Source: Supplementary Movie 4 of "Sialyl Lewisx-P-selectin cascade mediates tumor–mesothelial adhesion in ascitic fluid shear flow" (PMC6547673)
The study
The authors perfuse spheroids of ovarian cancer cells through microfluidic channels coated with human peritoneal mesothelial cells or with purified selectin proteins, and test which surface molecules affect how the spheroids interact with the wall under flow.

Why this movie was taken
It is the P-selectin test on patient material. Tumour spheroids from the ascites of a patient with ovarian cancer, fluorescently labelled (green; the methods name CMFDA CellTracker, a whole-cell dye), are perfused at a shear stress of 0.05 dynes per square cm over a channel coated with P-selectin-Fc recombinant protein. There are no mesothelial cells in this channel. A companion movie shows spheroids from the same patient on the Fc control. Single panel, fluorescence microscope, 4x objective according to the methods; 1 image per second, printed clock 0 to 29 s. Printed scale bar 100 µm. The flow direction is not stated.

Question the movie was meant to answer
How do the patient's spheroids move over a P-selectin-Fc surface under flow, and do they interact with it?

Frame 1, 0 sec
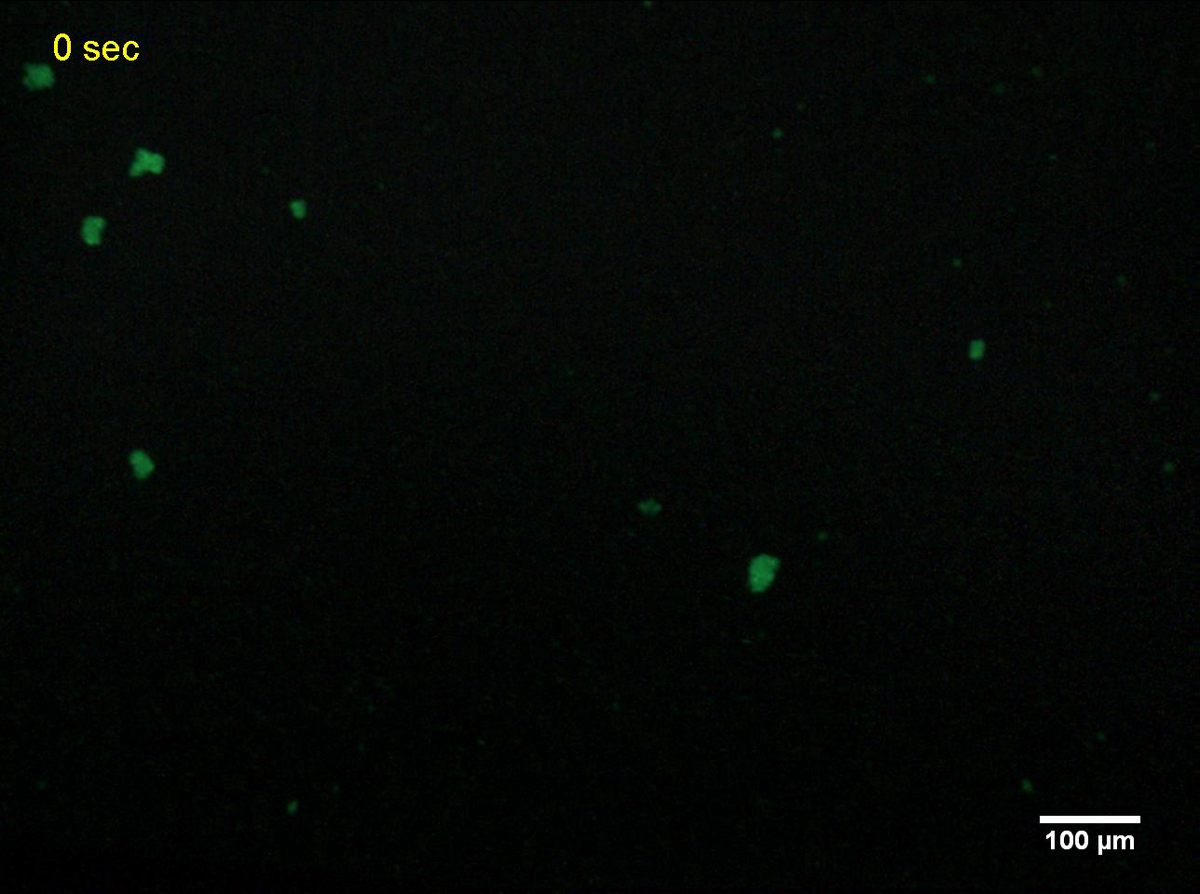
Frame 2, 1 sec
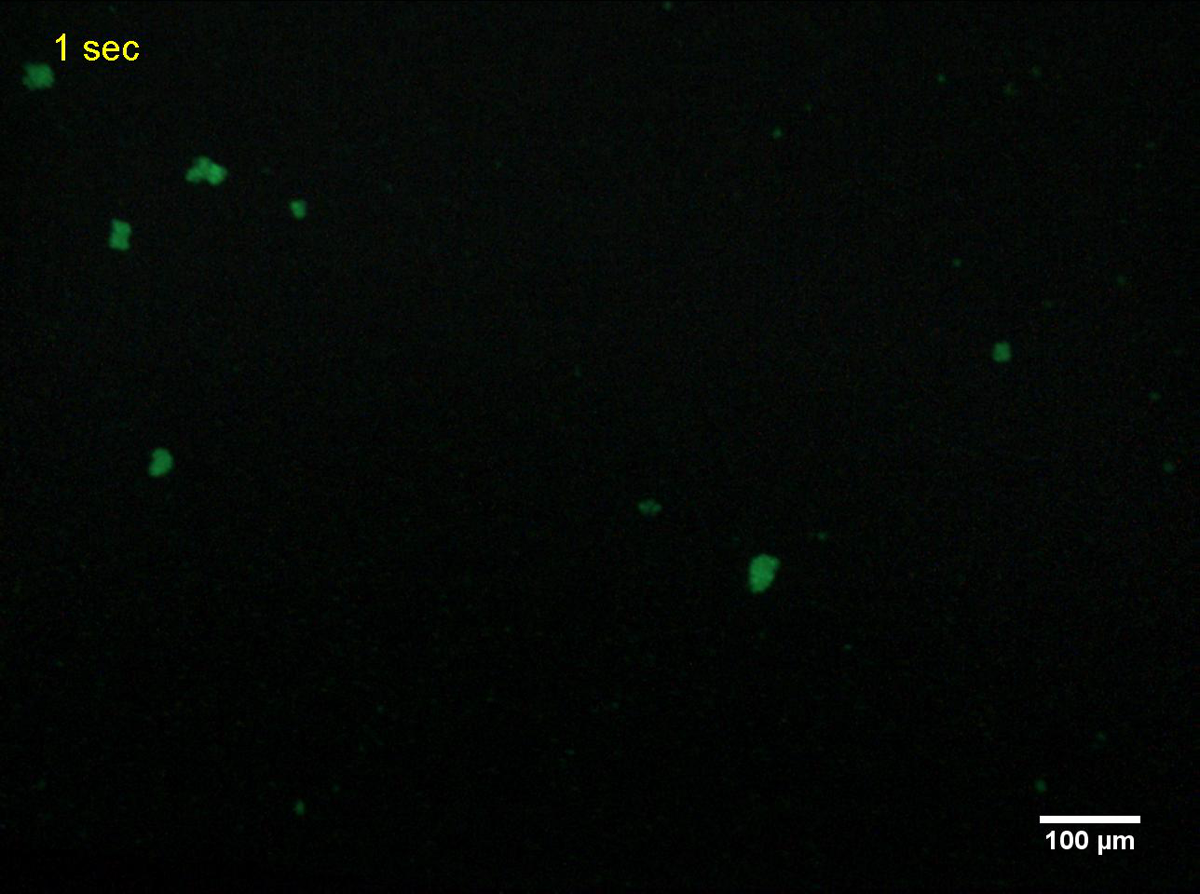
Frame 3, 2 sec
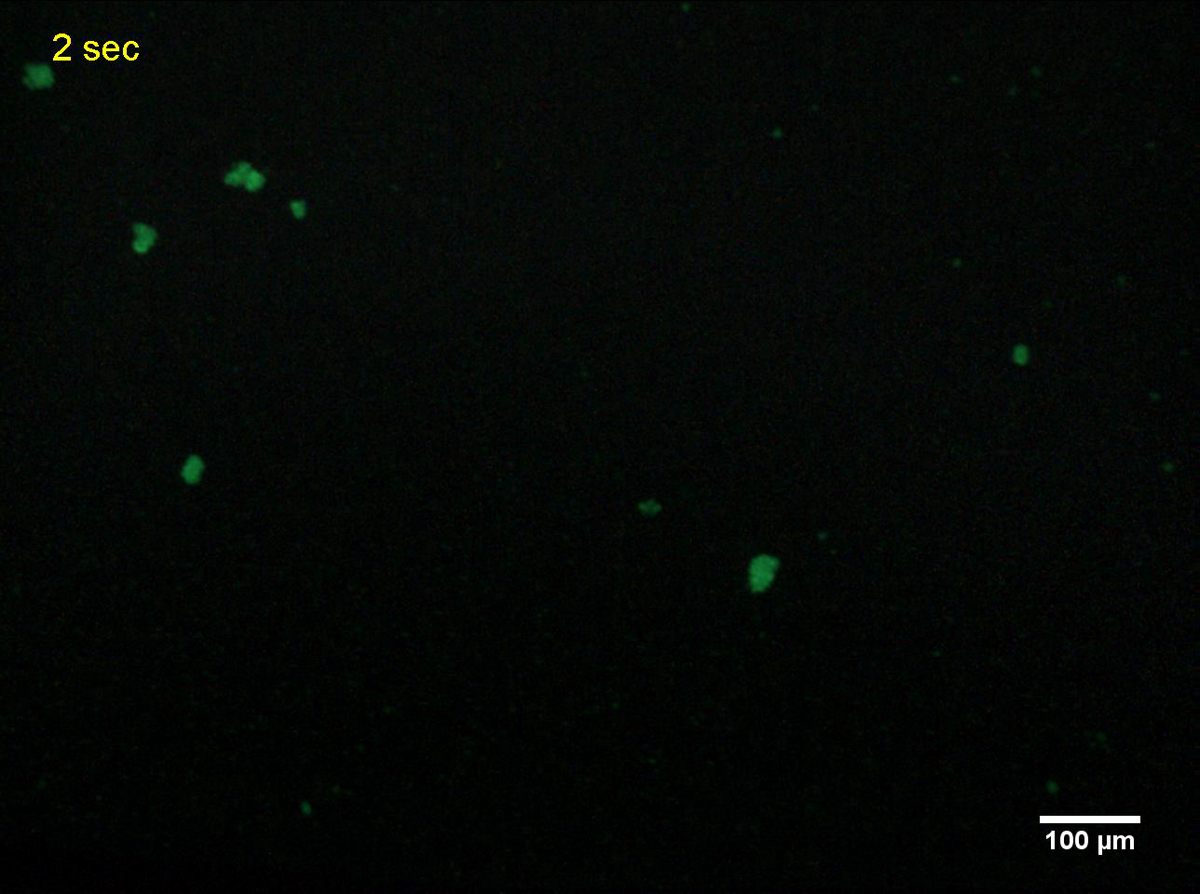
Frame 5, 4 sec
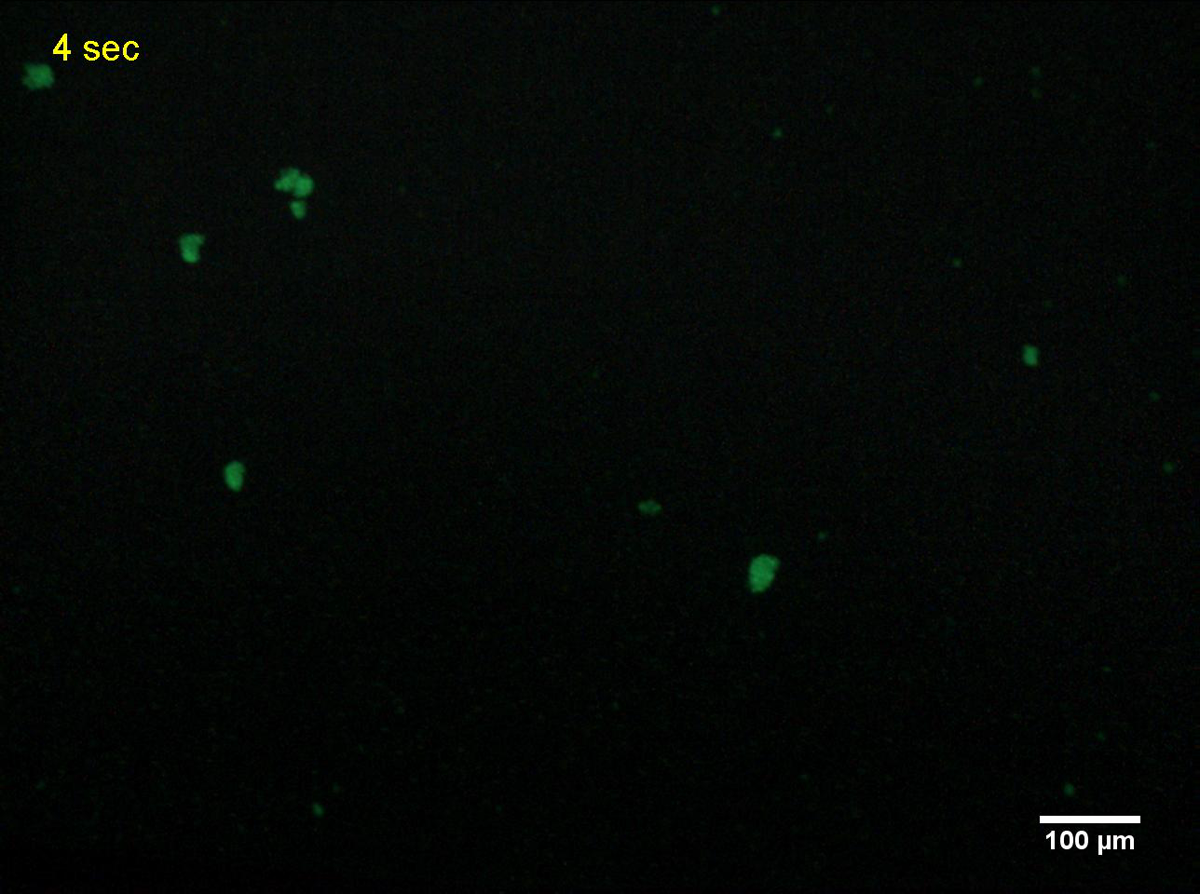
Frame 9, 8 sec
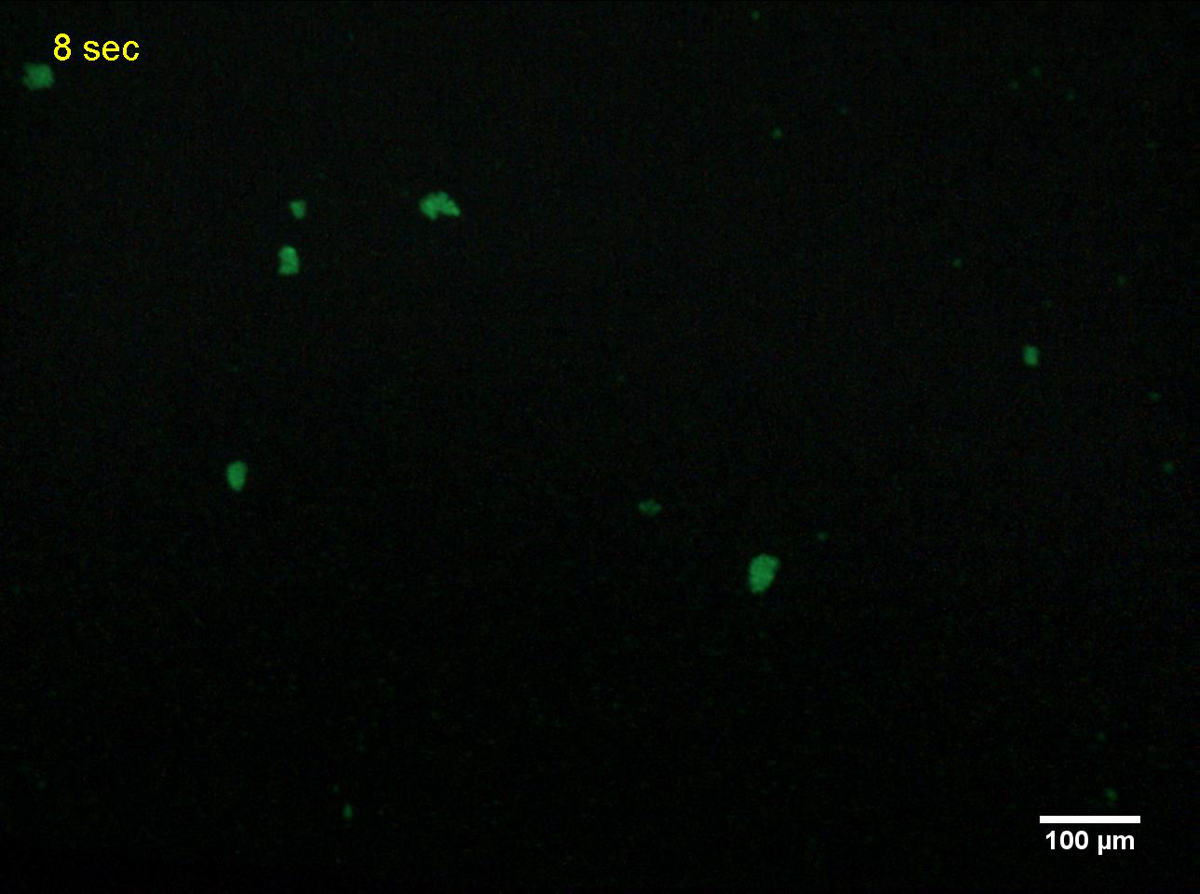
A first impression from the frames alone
A purified selectin wall gives firm arrest with almost no creep, and no slow-rolling state is seen. Seen: the seven bodies spend roughly 176 body-seconds arrested with no release, and the only net slip clearly noted is about 6 µm in the small downstream body. The lowest and three-lobed clusters go from about 19-23 µm/s to nearly zero within about a second, and no cluster shows a sustained crawl of a few µm/s. Known: selectins typically support rolling because bonds break quickly, and this wall has no mesothelial cells. Inference: at 0.05 dyn/cm² the drag per bond may be too small to peel a multicellular contact, so a selectin alone could act as an anchor. In ascites, P-selectin might then need no second adhesion system to hold a cluster. Nonspecific sticking is made less likely, not excluded, by the single Fc movie with no arrests.

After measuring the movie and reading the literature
Tumour clusters lock onto P-selectin without slow rolling
In one movie of a wall coated only with P-selectin, 7 of 10 tumour bodies from a patient were stuck and none let go, and the three caught on film stopped within one to three seconds and shifted only 3-7 micrometres, a firm hold that the source paper already reports.

What is missing comes first. The movies hold no EDTA, blocking antibody, shear step or second P-selectin channel for this patient's cells, so cause and mechanism cannot be read from them.

Selectins are known for rolling, because their bonds break quickly; on vessel walls integrins usually make the final stop. This wall carries only P-selectin-Fc. On it, 7 of 10 tumour bodies are arrested for about 178 body-seconds, with no release, while neighbours keep moving. Three were captured on film, falling from 19-38 µm/s to below 2 µm/s in one to three frames. The first reader saw one slip; all three settle 3-7 µm over seconds, one by pivoting, then stay fixed. No traveller shows a step of 1-8 µm/s. The same tracker finds such crawling in Movie 1, though there on larger spheroids over mesothelial cells. Bodies that do not stop move at 18-33 µm/s, as on Fc.

On Fc, 0 of 9 bodies arrest (p = 0.003). The contrast falls to p = 0.009 without two dim bodies and to 0.044-0.055 if only bodies seen moving are counted. More specks are stuck here than on Fc, and one small Fc body also slows for three seconds.

The interpretation is partly supported. I estimate 14-50 pN of drag per body (inference), which a few bonds could share. A multicellular contact is not needed, since cell-sized bodies arrest. Selectin as sole anchor is doubtful: in the paper's Supplementary Fig. 4, EDTA during perfusion abolishes capture of SKOV-3 spheroids on P-selectin-Fc, yet spheroids already bound all stay in EDTA up to about 0.4 dyn/cm2, eight times the stress here. Selectin may catch while another contact helps hold. I found no EDTA exposure time.

The main result is in the source paper. Fig. 3f gives about 41% adhesion for patient tumours and zero on Fc; Supplementary Fig. 4c shows full retention to 6 dyn/cm2. The text says the spheroids "rolled and adhered", but each rolling velocity I saw plotted is on mesothelial cells, and this movie shows no slowed state. Firm arrest on purified P-selectin is known for neutrophils; carcinoma cells roll on P-selectin at ten-fold higher stress.

What is left as new is small: three settling slips and no slow state in one 30-second field at one image per second, in bodies smaller than the stated 70-100 µm. The open question is what holds the cluster after P-selectin has caught it.

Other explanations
1. Selectin captures, then a calcium-independent or nonspecific contact helps hold (about 35% as contributor; overlaps with the best explanation). For: EDTA-resistant retention to about 0.4 dyn/cm2; slips that fade in seconds. Against: SKOV-3 spheroids, not these cells; no EDTA exposure time or detachment protocol found in Methods.
2. Wholly nonspecific stickiness of this channel (about 15%). For: about a dozen sub-cell-sized specks fixed here versus three on Fc; 4 of 7 arrested bodies were stuck before filming, two dim enough to be debris; E- and L-selectin-Fc hold about 20-30% of HEYA8 spheroids (Supp Fig. 3c) and NM-CSCs bind P-selectin-Fc at about 23% (Fig. 3e). Against: pooled patient adhesion is zero on Fc and a few per cent on E- and L-selectin-Fc; EDTA blocks capture.
3. Slow rolling exists but was missed (about 25%). For: one image per second, only 3 captures and 3 travellers; the post-capture slips (0.2-3.4 µm/s) may be a brief rolling phase. Against: 0 slow steps in travellers; the same tracker finds crawling in Movie 1.
4. Travellers are themselves rolling at 18-33 µm/s (about 10%). For: slower than a crude shear-rate-times-radius estimate of 53-98 µm/s. Against: Fc travellers go equally fast.
5. Drift, duplicate frames or flow stop (under 2%): excluded by fixed bodies and moving neighbours.

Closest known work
Nearest: PMC6547673 (opened), the source: same firm arrest on P-selectin-Fc with shear, density and EDTA tests. Left as new: only the 3-of-3 settling slip and the absence of a slow state in one 30 s field.
PMC5291781 (opened): neutrophils firmly adhered on immobilized P-selectin at 0.02-0.2 Pa without chemokines; other cell, higher stress.
PMC3974710 (opened): its introduction cites firm adhesion of small-cell lung cancer cells to an E-selectin fusion protein under flow; other selectin.
PMC5663538 (opened): colon carcinoma cells roll on P-selectin at 0.5-1.5 dyn/cm2; differs, rolling at 10-fold or more higher stress.
PMC7013535 (opened): catch-bond model with firm, rolling and bistable states set by shear rate.
PMC7463917 (opened): review from the same group; the usual view that selectin contact activates integrins, which mediate firm adhesion.
Carroll 2018 (Cancer Res): not opened, known only through the peer review file.

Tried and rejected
Traveller slowing versus Fc: none found. Flow stop or pulsation as cause of arrest: rejected, neighbours keep moving; mean pairwise speed correlation 0.25 here, 0.50 on Fc. Duplicate frames, drift: none. Need for multicellular contact: rejected. A follower track that jumped from one body to another at frame 5 was discarded. My earlier hand-summed capture rate (p = 0.04) mixed in a body below the size limit; counted from tracks of >=150 px it is 3 captures in about 91 moving steps versus 0 in 213 on Fc, (91/304) cubed = 0.027 (arithmetic on), still weak. EDTA exposure time: searched for, not found.

